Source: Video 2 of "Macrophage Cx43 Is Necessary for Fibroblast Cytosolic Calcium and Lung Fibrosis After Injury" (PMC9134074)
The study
The authors use bleomycin lung injury in mice, live lung slices and cell co-culture to ask how macrophages signal to fibroblasts, with a focus on extracellular ATP and fibroblast calcium.

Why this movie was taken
It shows the injured condition; Supplementary Video 1 is the steady-state counterpart. A live 400 µm precision-cut lung slice from a Col1a2-CreERT2: R26-LSL-Salsa6f: MacBlue mouse, 7 days after bleomycin, is filmed by two-photon microscopy at 35-37°C. Salsa6f is tdTomato fused to the calcium indicator GCaMP: red (tdTomato) marks fibroblasts, and green (GCaMP) is brighter when cytosolic calcium rises, so red plus green overlap looks orange to yellow. Blue is CFP from MacBlue, used to show monocyte-derived macrophages. Single merged panel. The caption says 20 minutes, one image every 5 s, but the file has only 50 frames, so the real time per frame is unsure. No clock is printed. Scale bar probably 50 µm (from the matching figure).

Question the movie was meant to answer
What is the cytosolic calcium signal in fibroblasts of the injured lung, and how does it behave over time?

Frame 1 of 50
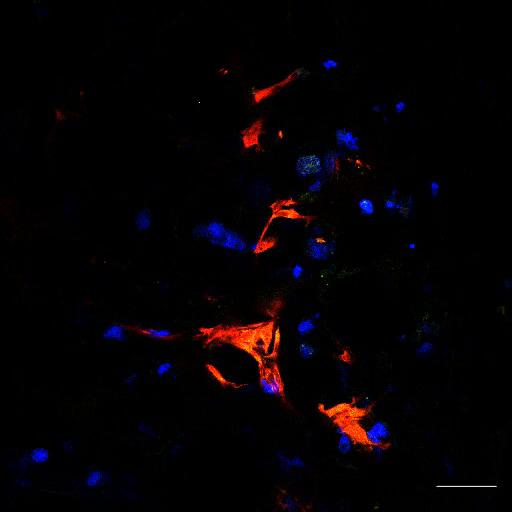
Fibroblasts in this living lung slice lie in the alveolar walls, where they make collagen and bear tension, and after injury they share that space with recruited macrophages. At day 7 after bleomycin the lung is typically passing from inflammation into matrix deposition. The experiment probes whether this setting changes fibroblast calcium: extracellular ATP can open P2X channels or drive P2Y/IP3 release from internal stores, and calcium in turn can promote contraction and profibrotic gene expression. Because Salsa6f fuses GCaMP6f to tdTomato, GCaMP relative to tdTomato reports calcium largely independently of how much reporter a cell makes.

The fibroblasts already differ in calcium. The large branched fibroblast, or cluster, bordering a dark gap that is probably an airspace, and the sheet-like one farther along, carry clear GCaMP signal over tdTomato, while two smaller fibroblasts are mostly tdTomato, suggesting lower calcium. CFP-positive macrophages are scattered throughout; one overlaps the foot of the branched fibroblast and two flank the sheet-like one, close enough for short-range signalling, though one optical plane cannot prove contact. A few rounder CFP cells also emit in the GCaMP channel, probably autofluorescence. One frame cannot separate sustained elevation from a passing spike.

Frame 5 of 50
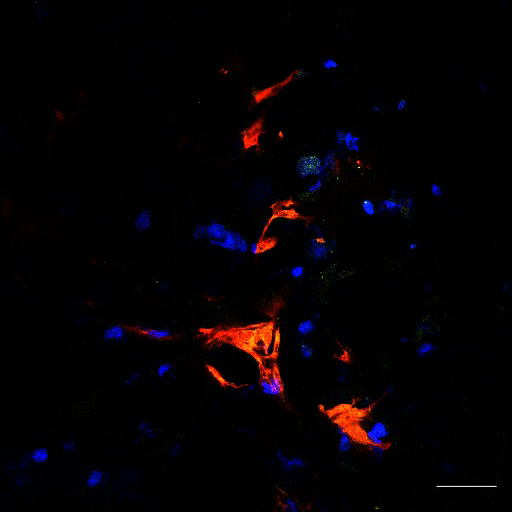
The two high-calcium fibroblasts flicker briefly together, then return. GCaMP rises over tdTomato at frame 2 by roughly a quarter in the branched cell and by about 15% in the sheet-like one, and is back near its starting level by frame 3, with tdTomato almost unchanged. The two small fibroblasts stay mostly tdTomato throughout, so this is not a tissue-wide wave or a general change in brightness. The interval is about 20 s at the stated frame rate, or roughly 100 s if the 50 frames span 20 minutes. GCaMP6f signal usually falls within seconds of a brief calcium pulse, so the bright cells probably hold a raised baseline through continuing entry or store release and add a short pulse to it. A signal reaching both cells, such as ATP or stretch, could make them rise together, but one event could also be coincidence. Without a calcium-free reference the absolute level is unknown.

The macrophages are only subtly active. A few CFP-positive cells in the upper tissue change outline or shift by a fraction of a cell width, consistent with local probing, while most stay put. None of these movements identifies a trigger for the pulse.

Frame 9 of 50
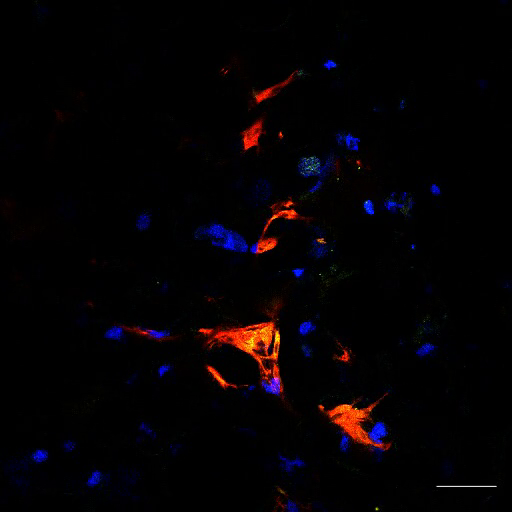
The branched fibroblast fires a short calcium rise on top of its already high level. GCaMP begins to climb relative to tdTomato at frame 7, peaks at frame 8 about 40% higher in the body and 60% higher in the strand beside the dark gap, and has already lost about half of the body's gain by now. The sheet-like fibroblast rises in the same frames, by about a quarter from its low at frame 6, and also falls back. tdTomato and outline hardly change in either cell and the two small fibroblasts stay mostly tdTomato, so a change in laser power is an unlikely cause and the rise is not tissue-wide.

Calcium in these two cells is therefore raised but fluctuating, and a second shared rise makes coincidence less likely. Store release with calcium entry, driven by a signal reaching both such as ATP or stretch, would fit; the frames do not show which.

A small tdTomato-positive fragment, probably a fibroblast process crossing the plane beside a rounded CFP cell, does the opposite: it loses half its GCaMP at frame 8 and regains it at 9. The macrophage overlapping the branched cell's foot stays put, and a small one nearby becomes more angular, but neither change identifies a trigger.

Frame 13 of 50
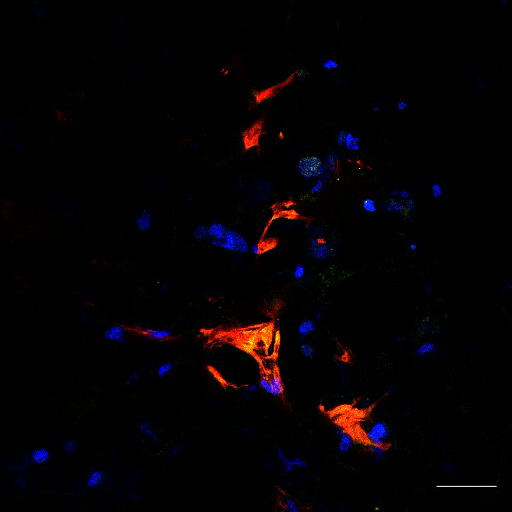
The branched fibroblast ends its large rise and adds a smaller one. GCaMP in its broad body and the strand beside the dark gap is almost back to the level before the rise at frame 10, climbs again to a weaker maximum at frame 12 and is easing now, while tdTomato stays level. Pumps are probably clearing calcium between renewed bouts of store release or entry, so the raised level is made of fluctuations rather than a smooth decline. The sheet-like fibroblast changes little.

The tdTomato-positive fragment beside the rounded CFP cell loses more than half of its GCaMP between frames 9 and 10 and then stays low. That fits the end of a brief local calcium transient. tdTomato also dims a little there, so a slight focus shift could contribute, but the loss of GCaMP is much larger.

Macrophages keep remodelling in place. The small angular one above the branched fibroblast becomes compact and oval, and one in the lower tissue shows a clearer, branched outline, consistent with probing. Neither change coincides with a clear fibroblast response.

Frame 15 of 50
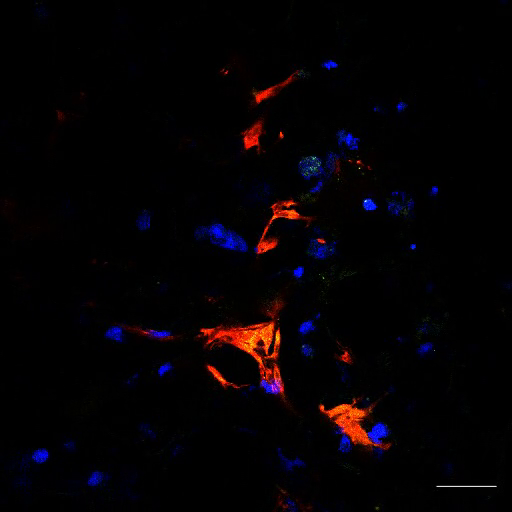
The fibroblasts are in a quiet spell, and no new transient begins. The branched cell's GCaMP has slipped back to about the level it had before its rises, still well above tdTomato-dominated cells in the broad body and the strand beside the dark gap. Its extra calcium has therefore been cleared, while the baseline itself stays high, probably because entry or store release continues to offset the pumps. The sheet-like fibroblast is also at its usual level, the fragment beside the rounded CFP cell stays low, and the two small fibroblasts remain mostly tdTomato. These lasting differences suggest that cells set their own baselines, whatever signals reach them in common.

The macrophages largely keep their places. One beside the branched fibroblast looks a little more drawn out toward a small CFP-positive spot, possibly a short probing process, without a matching calcium response. The rounded CFP cell next to the tdTomato fragment looks fuller while the sheet-like cell's thin upper process fades, so a slight focus shift may explain such small shape changes.

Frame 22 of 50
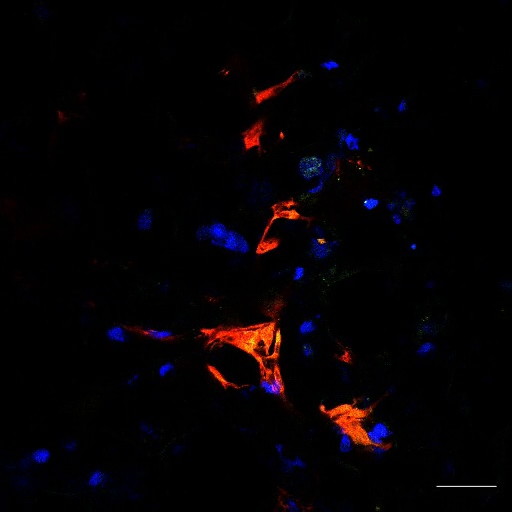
The sheet-like fibroblast steps up to a higher calcium level. Its GCaMP jumps over tdTomato by about 30% within one frame interval at frame 16, across the whole cell, and has fallen only a little since, while its tdTomato and outline hold. The branched cell rises in the same frames, by about a fifth at 16 and 17, and then partly relaxes. This is a third shared rise, and a sustained step needs calcium entry or repeated release, not one burst. A diffusible signal such as ATP, stretch or contact through unseen processes could link the two cells, which lie roughly 30 µm apart if the bar is 50 µm; a slight focus change around this time is not excluded. The two small fibroblasts do not respond.

The tdTomato-positive fragment beside the rounded CFP cell follows one frame later: its GCaMP is low through frame 16, jumps at 17, peaks at 18 and is still high now. It keeps varying on its own, so a common trigger is uncertain. Store release prolonged by entry fits, though tdTomato material taken up by that cell is not excluded.

A large, faint CFP cell farther into the tissue goes from round to lobed, with a compact CFP spot at its edge; this could be remodelling or a second cell entering the plane.

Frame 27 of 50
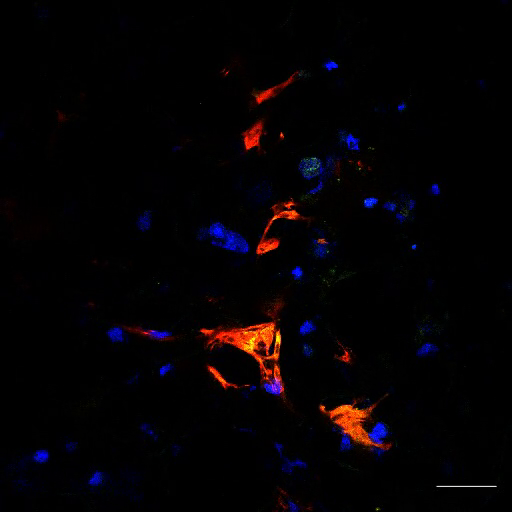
The tdTomato-positive fragment beside the rounded CFP cell now goes through repeated calcium swings. Its GCaMP falls by frame 23, stays low at 24, rebounds at 25, drops again at 26 and is intermediate now, while its tdTomato persists. Together with the earlier episodes, this strengthens the case for irregular oscillation, probably cycles of IP3-driven store release and pump reuptake. The adjacent macrophage could supply ATP pulses, but its small outline changes do not reveal a trigger, and focus shifts remain possible in so small a target.

The large fibroblasts do not share this rhythm. They drift up slowly instead, and together: between frames 23 and 27 GCaMP gains a little under a fifth in the branched cell's strand and about a seventh in the sheet-like cell, with less change in the branched body. The injured tissue therefore shows both sustained and intermittent calcium signals, while the two small fibroblasts remain mostly tdTomato.

Macrophages still remodel locally: the small one above the branched fibroblast becomes more angular, without a clear fibroblast response.

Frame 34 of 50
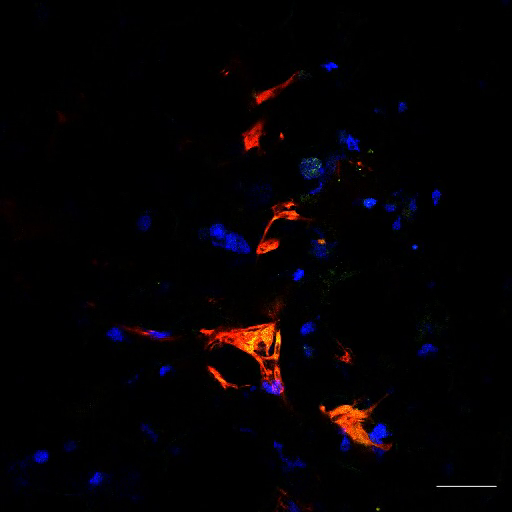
The fragment beside the rounded CFP cell keeps cycling its calcium. Its GCaMP is moderate through frame 29, lower at 30 and 31, high for only one sampled frame at 32, low again at 33 and partly recovered now. tdTomato persists throughout, so repeated store release and reuptake remains the likeliest cause, although focus could still contribute. The sampling is probably too coarse to give the true rhythm. The large fibroblasts follow a slower course: GCaMP in the sheet-like cell and in the branched cell's strand sags to a low at frame 31 and recovers in both by now, with much less change in the branched body. The large cells thus keep moving in parallel while the fragment does not join them.

Some macrophages are now clearly more mobile. Among the CFP cells far to the fragment's side, one draws out from a loose cluster and lengthens by frame 29, and a neighbour elongates and shifts by roughly half a cell width. This looks like slow crawling or probing within the tissue. The branched macrophage in the lower tissue holds out a longer process with a swollen tip, while the one at the branched fibroblast's foot stays put. None of these changes coincides with a clear calcium rise.

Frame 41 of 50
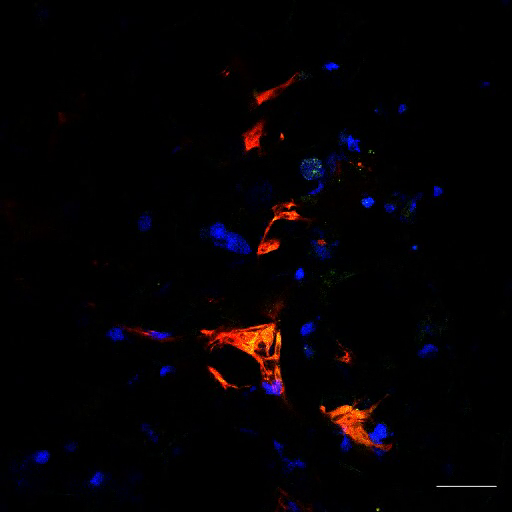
The sheet-like fibroblast fires a brief local calcium rise. Its GCaMP climbs over tdTomato by about a quarter at frame 39 in the part facing away from its two large flanking macrophages, stays high at 40 and has largely fallen by 41. The rest of the cell does not join, and tdTomato and outline hold, so a focus shift is unlikely. Local store release or calcium entry followed by pump clearance fits. A few frames earlier, at 36, the sheet-like cell and the branched cell's strand were both up; by 39 the strand has dropped back while the sheet-like cell fires, so this transient belongs to one cell. The flanking macrophages barely move, so an ATP trigger remains unproven.

The fragment beside the rounded CFP cell is mostly quiet. Its GCaMP falls by frame 35, shows one small rebound at 38 and is low again from 39, so its cycling weakens into a pause.

The macrophage that had drawn out from its loose cluster gradually retreats and rejoins it, which looks more like back-and-forth probing than sustained migration.

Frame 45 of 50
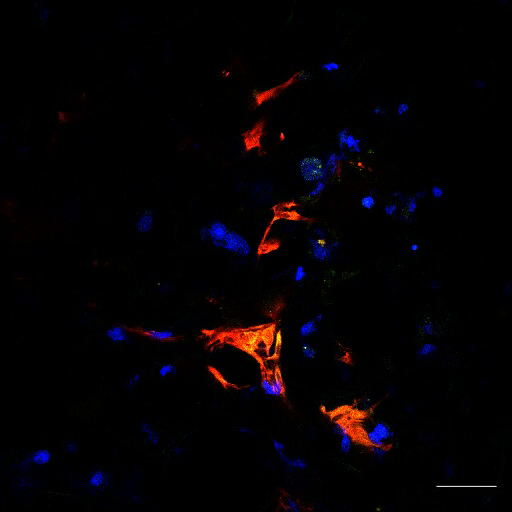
The fragment at the edge of the rounded CFP cell ends its pause and fires another calcium rise. Its GCaMP stays low through frame 43, jumps about threefold within one frame interval at 44 and is still high at 45, while its tdTomato changes little. The abrupt onset after a long quiet phase fits store release that must cross a threshold after refilling, though a pulse of ATP would look the same. Return of the signal at the same spot makes inert engulfed debris less likely, but since GCaMP is also pH-sensitive, material inside the macrophage is not fully excluded. The nearest labelled fibroblast, an arched cell whose edge lies roughly 20 µm away if the bar is 50 µm, does not follow.

The sheet-like fibroblast stays near the level it had before its local rise at frames 39 and 40, so that rise was brief. The branched fibroblast gains slightly in GCaMP along its strand, within its earlier range. The smaller macrophage flanking the sheet-like cell starts to spread a process along the fibroblast's edge, and this closer apposition brings no calcium rise in that cell.

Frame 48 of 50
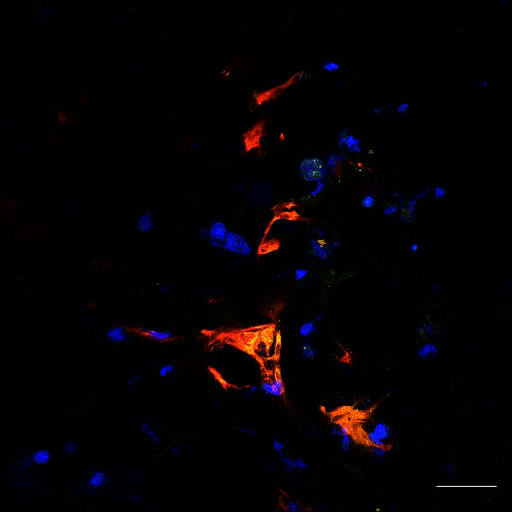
The tdTomato-positive fragment is coming down slowly from its renewed calcium rise instead of dropping straight back. GCaMP over tdTomato declines step by step from frame 45 and is about a quarter lower by 48, yet still more than twice its level in the pause, so this episode has lasted at least five sampled frames, unlike the single-frame rise at 32. Such a drawn-out fall probably needs calcium entry, or repeated release too fast to resolve, to oppose the pumps. The variable duration argues against a fixed-period oscillator.

The large fibroblasts add no new transient: the branched cell and the sheet-like cell stay at their present raised levels, while the two small fibroblasts remain mostly tdTomato.

Macrophages keep probing. In the loose cluster, one again extends a process toward its neighbour by frame 48, supporting extend-and-retract behaviour. The smaller macrophage flanking the sheet-like fibroblast thins its body as more of its CFP lies along the fibroblast's edge, and the small one above the branched fibroblast becomes more triangular. None of these changes coincides with a fibroblast calcium response.

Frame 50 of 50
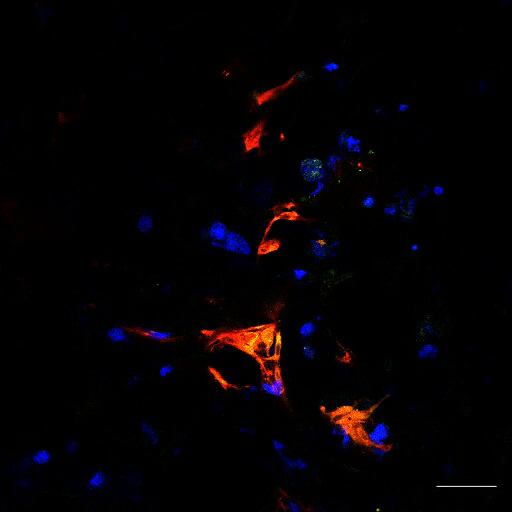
The tdTomato-positive fragment continues to come down from its latest calcium rise. Its GCaMP relative to tdTomato falls further at frame 49 and levels at 50, at a little over half of its peak but still about twice the level of its earlier pause, so pumps are outpacing entry or release without yet restoring the low state. The fragment also alters shape slightly, so focus may contribute.

The two high-calcium fibroblasts finish modestly above where they began, by roughly a fifth in GCaMP over tdTomato, although gradual tdTomato loss adds to this in the sheet-like cell. The two small ones remain mostly tdTomato. In the loose macrophage cluster, the extended process looks thinner, without a fibroblast response.

Over the whole movie, fibroblast calcium in this injured slice is heterogeneous, with raised but fluctuating levels, occasional transients and one irregularly cycling fragment, and no tissue-wide wave. The branched and sheet-like cells often rise and fall together, so calcium is not set wholly cell by cell. Macrophage-derived ATP could contribute, but no macrophage movement here reliably precedes a rise. Attributing the pattern to injury needs the steady-state movie, and attributing it to ATP needs receptor blockade or ATP degradation.

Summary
Fibroblasts in the alveolar walls of this day-7 injured lung hold different calcium levels, probably by balancing entry and store release against pumps. GCaMP relative to tdTomato stays high in the sheet-like fibroblast and in the body and strand of the branched one, and low in the branched cell's far arm and two small fibroblasts; an arched fibroblast is in between. The two bright cells fluctuate, often together: both rise at frame 2, at 7-8 and at 16-17. The branched cell peaks at frame 8, is nearly back by 10 and rises again at 12. The sheet-like cell steps up by about 30% at frame 16 and stays mostly above its starting level, with an added local rise at 39-40. A tdTomato-positive fragment beside a rounded CFP cell cycles irregularly: it dips at 8, falls at 10, rises at 17, swings through 23-38, pauses until 43, jumps about threefold at 44 and eases from 46. Most macrophages hold position, reshaping or extending and retracting processes; one in the lower tissue lengthens a process, taking its span from roughly 22 to 34 µm if the bar is 50 µm. No macrophage movement reliably precedes a fibroblast rise. The movie spans about 4 minutes at 5 s per frame, or about 20 minutes if it was subsampled.

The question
Fibroblast calcium in this injured slice is heterogeneous: raised and fluctuating in some cells, low in others, with local transients and no tissue-wide wave. Frames 1, 13, 27, 41 and 50 show the lasting differences; 2, 7-8 and 16-17 the shared rises; 39-40 the local rise; 8-10, 17, 23-38 and 44-50 the fragment's cycling. In the steady-state movie (13 frames) the few labelled fibroblasts are dim in GCaMP: the largest has a displayed GCaMP-to-tdTomato ratio of about 0.09 and is flat, against about 0.12-0.13 in the two small cells here and 0.25-0.35 in the bright ones. This fits more and livelier calcium signal after injury, but it compares one field with one field, display settings may differ, calcium is not calibrated, and the uncertain frame interval prevents rates from being given. Whether macrophage ATP drives it needs perturbation.

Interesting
1. The cycling fragment overlaps a rounded CFP cell. It could be a fibroblast process with its own calcium store, or reporter taken up by a macrophage, where pH could alter GCaMP. The rounded cell may be an alveolar macrophage, which in MacBlue lungs is large and round, unlike the small amoeboid monocyte-derived cells [PMC4521583]. I am confident that the signal varies, but unsure of its identity. Fast z-stacks, a lysosomal dye and apyrase would help.

2. The branched and sheet-like fibroblasts, about 30 µm apart, vary together without a detectable lag (correlation about 0.6), while the fragment and small fibroblasts do not follow. A shared diffusible signal, stretch or contact through unseen processes could explain it. I have moderate confidence in the coupling, since a small focus effect is not excluded, and none in its cause. Apyrase, P2 blockade and gap-junction blockade would separate these.

3. Fibroblasts in one field hold different calcium levels. They could be different subtypes or activation states, or be under different wall tension. I am confident of the difference in ratio, but its cause is a guess. Ionomycin/EGTA calibration followed by staining the same cells for αSMA or Cthrc1 would test it.

4. The sheet-like cell's rise at 39-40 was confined to the part facing away from its large flanking macrophages, and when one of these later spread along its edge no rise followed. Calcium may be released locally, without those macrophages as the trigger. I have low to moderate confidence, from one event. Faster volumetric imaging with an extracellular ATP sensor would test it.

